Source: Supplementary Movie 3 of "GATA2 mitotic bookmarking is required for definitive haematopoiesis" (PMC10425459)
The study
The authors ask whether three transcription factors used to reprogram fibroblasts into blood-forming cells (GATA2, GFI1B and FOS) stay on chromatin while cells divide. They fuse each factor to a red fluorescent protein and film living cells.

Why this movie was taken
It is the FOS movie in a set with one movie per factor. Human dermal fibroblasts, grown in culture, were transduced with mCherry-FOS (red) and with the histone fusion H2B-mTurquoise (blue), which marks DNA. Where the two overlap the colour looks pink or magenta. The legend also mentions phase contrast for cell shape, but it is not evident in the two frames seen. Widefield live imaging, one picture about every 10 min for over 24 h, clipped to one cell division and played at 4 frames per second. The printed clock runs from 0 to 202 min. One panel. Scale bar 10 µm.

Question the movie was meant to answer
Where is the FOS signal relative to the DNA before, during and after cell division, and does this change over time?

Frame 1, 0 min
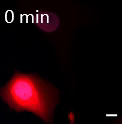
These human dermal fibroblasts carry two labelled proteins: H2B-mTurquoise, built into nucleosomes and so marking DNA in every phase of the cell cycle, and mCherry-FOS. FOS is a bZIP protein that pairs with JUN family partners to form AP-1, which binds short DNA motifs at enhancers and promoters. It is made in the cytoplasm and imported into the nucleus. At mitosis the chromosomes condense and the nuclear envelope breaks down, so a factor no longer confined by the envelope stays with DNA only if it binds there; many factors disperse, while some stay and may help daughters restart the same genes. The movie tests which FOS does.

Both visible nuclei are in interphase: each H2B signal fills a smooth, rounded nucleus about 15–20 µm across, with no condensed chromosomes. In the brighter cell, FOS overlaps the DNA but also fills the surrounding cytoplasm, probably because strong expression outpaces import or retention, though out-of-focus widefield light adds to that halo. The signal there looks near saturation, so the nuclear-to-cytoplasmic ratio cannot be judged. The dimmer cell expresses far less, and its FOS is mostly nuclear. Overlap with DNA at this stage shows nuclear residence, not chromatin binding. Which cell will divide is not yet clear.

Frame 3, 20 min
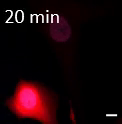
Both fibroblasts are still in interphase and appear to be migrating. Their nuclei travel in the same general direction but by different distances, roughly 8 µm in the bright cell and somewhat more in the dim one, so field drift alone cannot explain it. In the bright cell the rear margin and a side protrusion draw in behind the nucleus while the opposite margin stays nearly in place, as expected when a crawling cell pulls its body forward. Actomyosin contraction, passed to the nucleus through the LINC complex, probably does this and may also explain why both nuclei become more oval.

H2B still fills smooth-edged nuclei with no condensed chromosomes. Small dark spots inside them are probably nucleoli, which exclude much of the chromatin; in mitosis they would disassemble. FOS has not redistributed: it remains nuclear plus cytoplasmic in the bright cell and mostly nuclear in the dim one. This is a stable pre-mitotic baseline, and neither cell yet shows signs of entering division.

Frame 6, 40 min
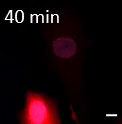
Both fibroblasts keep migrating and neither has entered mitosis. Over 20 min both nuclei travel about 15 µm, the bright cell's almost twice as far as in the previous interval, at a steady pace. Their paths diverge by about 20°, and a nearby thin cell process shifts much less, so field drift can account for only part of this. Behind the bright cell's nucleus, the rear margin and side protrusion keep drawing in, which fits rear contraction; its leading side is now out of view.

The dim cell's nucleus changes from an oval along its path to a rounder shape, slightly wider across it, with a flattened rear. Shifting cytoskeletal forces or nuclear rotation probably cause this. Rounding can also precede mitosis, but the smooth H2B outline and persistent dark, probably nucleolar, spot show no chromosome condensation. FOS keeps its interphase distribution in both cells, so crawling and nuclear reshaping do not visibly displace it.

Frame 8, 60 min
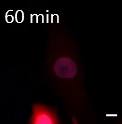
Both fibroblasts remain in interphase and keep crawling. The dim cell's nucleus advances about 19 µm at a nearly steady pace, with its faintly FOS-labelled body tapering behind it and extending ahead. This spread, elongated form argues against mitotic rounding. The bright cell's nucleus and rear margin move about 10–13 µm together, so its tail is keeping up; most of that cell has left view, so the dim cell is now the better candidate for the division shown.

The dim nucleus lengthens along the path, then returns to a rounder form with a flattened front. This reversal favours changing cytoskeletal forces over the pre-mitotic rounding considered earlier. Its dark spot stays close to the nuclear centre and becomes slightly clearer. The spot loses relatively more FOS than H2B signal, consistent with FOS being sparse in a nucleolus. Its persistence and the smooth H2B outline show no chromosome condensation. FOS remains mainly nuclear, as expected while the envelope is intact, so this interval does not yet test mitotic retention.

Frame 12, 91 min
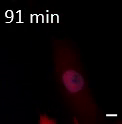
The dim fibroblast slows and draws in around its nucleus but stays in interphase or, at most, the very start of prophase. Its nucleus travels about 14 µm in 31 min, only 2–3 µm of that in the last 10 min. The FOS-labelled body narrows as its rear margin advances, and the nucleus becomes smaller in outline and oval along the cell. Adhesions are probably loosening and the cell thickening, which can precede mitotic rounding, but a migration pause would look similar.

By 91 min, FOS is brighter in both nucleus and cytoplasm, which argues against simple nuclear import. Thickening probably contributes, since widefield imaging sums signal through depth, but FOS seems to gain more than H2B, so new synthesis is possible. FOS also looks patchier and the probable nucleolus stands out more, perhaps hinting at chromatin reorganisation. The H2B outline remains smooth, without discrete chromosomes, so mitotic retention is still untested. The bright cell's nucleus has left view undivided.

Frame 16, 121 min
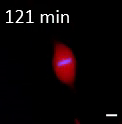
The former dim fibroblast enters mitosis and reaches metaphase within 30 min, so the 91 min slowing and narrowing were mitotic rounding rather than a migration pause. By 100 min its H2B has condensed into irregular chromosome masses, the nucleolar spot is gone, and FOS has spread from the nucleus through the whole cell, implying envelope breakdown. The cell rounds by pulling in its front: the leading end retracts more than 30 µm while the rear tip stays almost fixed, and the chromosomes are carried about 19 µm back toward it. The cell probably loses its front adhesions and keeps its rear ones, leaving a thick spindle-shaped body. Chromosomes are still unaligned at 111 min. By 121 min they form a compact plate, about 12–14 µm long, across the cell's long axis; spindle rotation probably helped align it.

FOS is now abundant outside the DNA, so most of it is not held on chromosomes. At 100 and 111 min it is about equally strong over the chromosomes and beside them. Over the metaphase plate it is about 6–12% weaker than in the adjacent cytoplasm, so the condensed chromosomes exclude FOS rather than concentrate it. The dip is shallow probably because cytoplasm above and below the plate contributes in widefield, which could also hide a small bound fraction. Total FOS signal keeps rising, probably through cell thickening, perhaps with continued synthesis.

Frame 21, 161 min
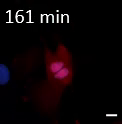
The fibroblast completes anaphase and cleaves, and its daughters rebuild nuclei that regain FOS. By 131 min the chromatid sets lie about 11 µm apart with a furrow between them, while FOS still fills the cytoplasm and is slightly weaker over both chromatid sets than beside them. By 141 min cleavage is advanced, the sets are about 14 µm apart, and FOS is clearly stronger over the chromatin than around it. By 151 min both H2B masses have rounded and decondensed, and FOS over them is about twice that in the nearby cytoplasm.

This timing fits nuclear import through a re-forming envelope, with retention on opening chromatin probably helping; early binding alone cannot be separated from import. The neighbouring nucleus has strong H2B but little FOS signal, so bleed-through is unlikely to explain the overlap.

Cytoplasmic FOS fades, probably through import and thinning as the daughters respread, first with short protrusions at 141 min and then in broad, faint sheets. Their nuclei come back to about 7 µm apart by 161 min, perhaps drawn by cytoskeletal forces during respreading. Whether abscission is complete cannot be seen.

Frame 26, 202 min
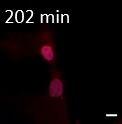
The daughters have returned to interphase and are crawling apart, each with FOS mainly in its nucleus again. Their nuclei separate from about 7 to 33 µm, slowly at first and then by roughly 9–12 µm per 10 min, as expected once new adhesions let each cell pull in its own direction. Faint FOS-labelled cytoplasm still lies between them, so abscission remains unresolved.

Both nuclei enlarge into smooth ovals, and small dark spots, probably re-forming nucleoli, appear within them. The daughters started with similar signals, but one nucleus spreads from about 75 to 155 µm² and becomes dimmer for both H2B and FOS, while its sister reaches only about 100 µm² and stays bright. Summed over each nucleus, H2B and FOS still agree within roughly 10% between the sisters, so the difference is mainly flattening and dilution rather than unequal import or turnover.

Cytoplasmic FOS fades further while the FOS summed in each nucleus rises by about 20–35% and H2B barely changes, consistent with continued import and cell spreading. Across this division FOS goes from mainly nuclear, to dispersed and slightly depleted over the metaphase and anaphase chromosomes, to nuclear again; a small mitotically bound fraction remains possible.

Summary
FOS enters the nucleus after synthesis and can bind DNA with JUN-family partners. While the envelope is intact, import and nuclear retention keep it concentrated there; once the envelope opens, only binding can hold it on chromosomes. From 0 to 91 min, the dim fibroblast crawls more than 50 µm with mostly nuclear FOS, then slows and narrows as it prepares to divide. By 100 min its chromosomes have condensed and FOS has spread through the cell, implying envelope breakdown. The cell rounds by retracting its front toward a nearly fixed rear, carrying its chromosomes about 19 µm back. They form a metaphase plate by 121 min and have separated by 131 min, with a furrow between them. FOS is rising over chromatin at 141 min and concentrated in the rounded, decondensing daughter nuclei at 151 min, probably through import and retention as envelopes re-form. By 202 min the daughters have respread and their nuclei lie about 33 µm apart, with mainly nuclear FOS. A brighter neighbour crawls out of view undivided, carrying abundant FOS in both nucleus and cytoplasm.

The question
FOS location clearly changes through division. It is mainly nuclear before (0–91 min), dispersed through the cell from chromosome condensation to anaphase (100–131 min), rising over chromatin at 141 min, and concentrated in daughter nuclei from 151 to 202 min. It is about level with the cytoplasm over the chromosomes at 100–111 min, and slightly weaker than in the adjacent cytoplasm over the metaphase plate (by about 6–12%) and the anaphase chromatids, so FOS is excluded from condensed chromosomes rather than retained. In the companion movie, GATA2 instead stands out strongly on the metaphase plate, so such retention would be visible in this kind of recording. The movie therefore answers the location question clearly for this one cell, but the chromatin-binding question only partly. In widefield, cytoplasmic FOS above and below the plate could mask a small bound fraction, and nuclear FOS in interphase does not prove DNA binding. In mouse stem cells, HSF2 looks excluded from mitotic chromosomes in live imaging yet keeps site-specific binding [PMC10250243], so visible exclusion does not rule out binding at particular sites.

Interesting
First, FOS signal rises from about 80 min into anaphase, and the nucleus gains about twice as much FOS as H2B (22% against 11%) before condensation. This could reflect synthesis or stabilisation near mitosis, but the total falls by about 10–15% when the daughters respread, so cell thickening and very thin cytoplasm falling below the display's black level may explain much of it. Confidence is low to moderate; volumetric imaging with an inert mCherry control and brief translation inhibition would help.

Second, the sister nuclei look unequal by 202 min, one compact and bright, the other broad and dim, yet each holds nearly the same total H2B and FOS (within about 10%). Dispersal through the mitotic cytoplasm may share FOS evenly between daughters, with unequal flattening creating the visible difference. Confidence is moderate in one pair; three-dimensional quantification across many pairs, including unequal-sized daughters, could test this.

Third, the brighter cell has abundant cytoplasmic FOS, whereas the dim cell's is mostly nuclear; bright GATA2 and GFI1B cells in the companion movies show no such cytoplasmic signal. Import capacity or JUN partners may become limiting at high FOS expression. Confidence is low because of saturation, out-of-focus light and possibly different display settings; graded FOS expression with or without added JUN, imaged confocally below saturation, would test it.

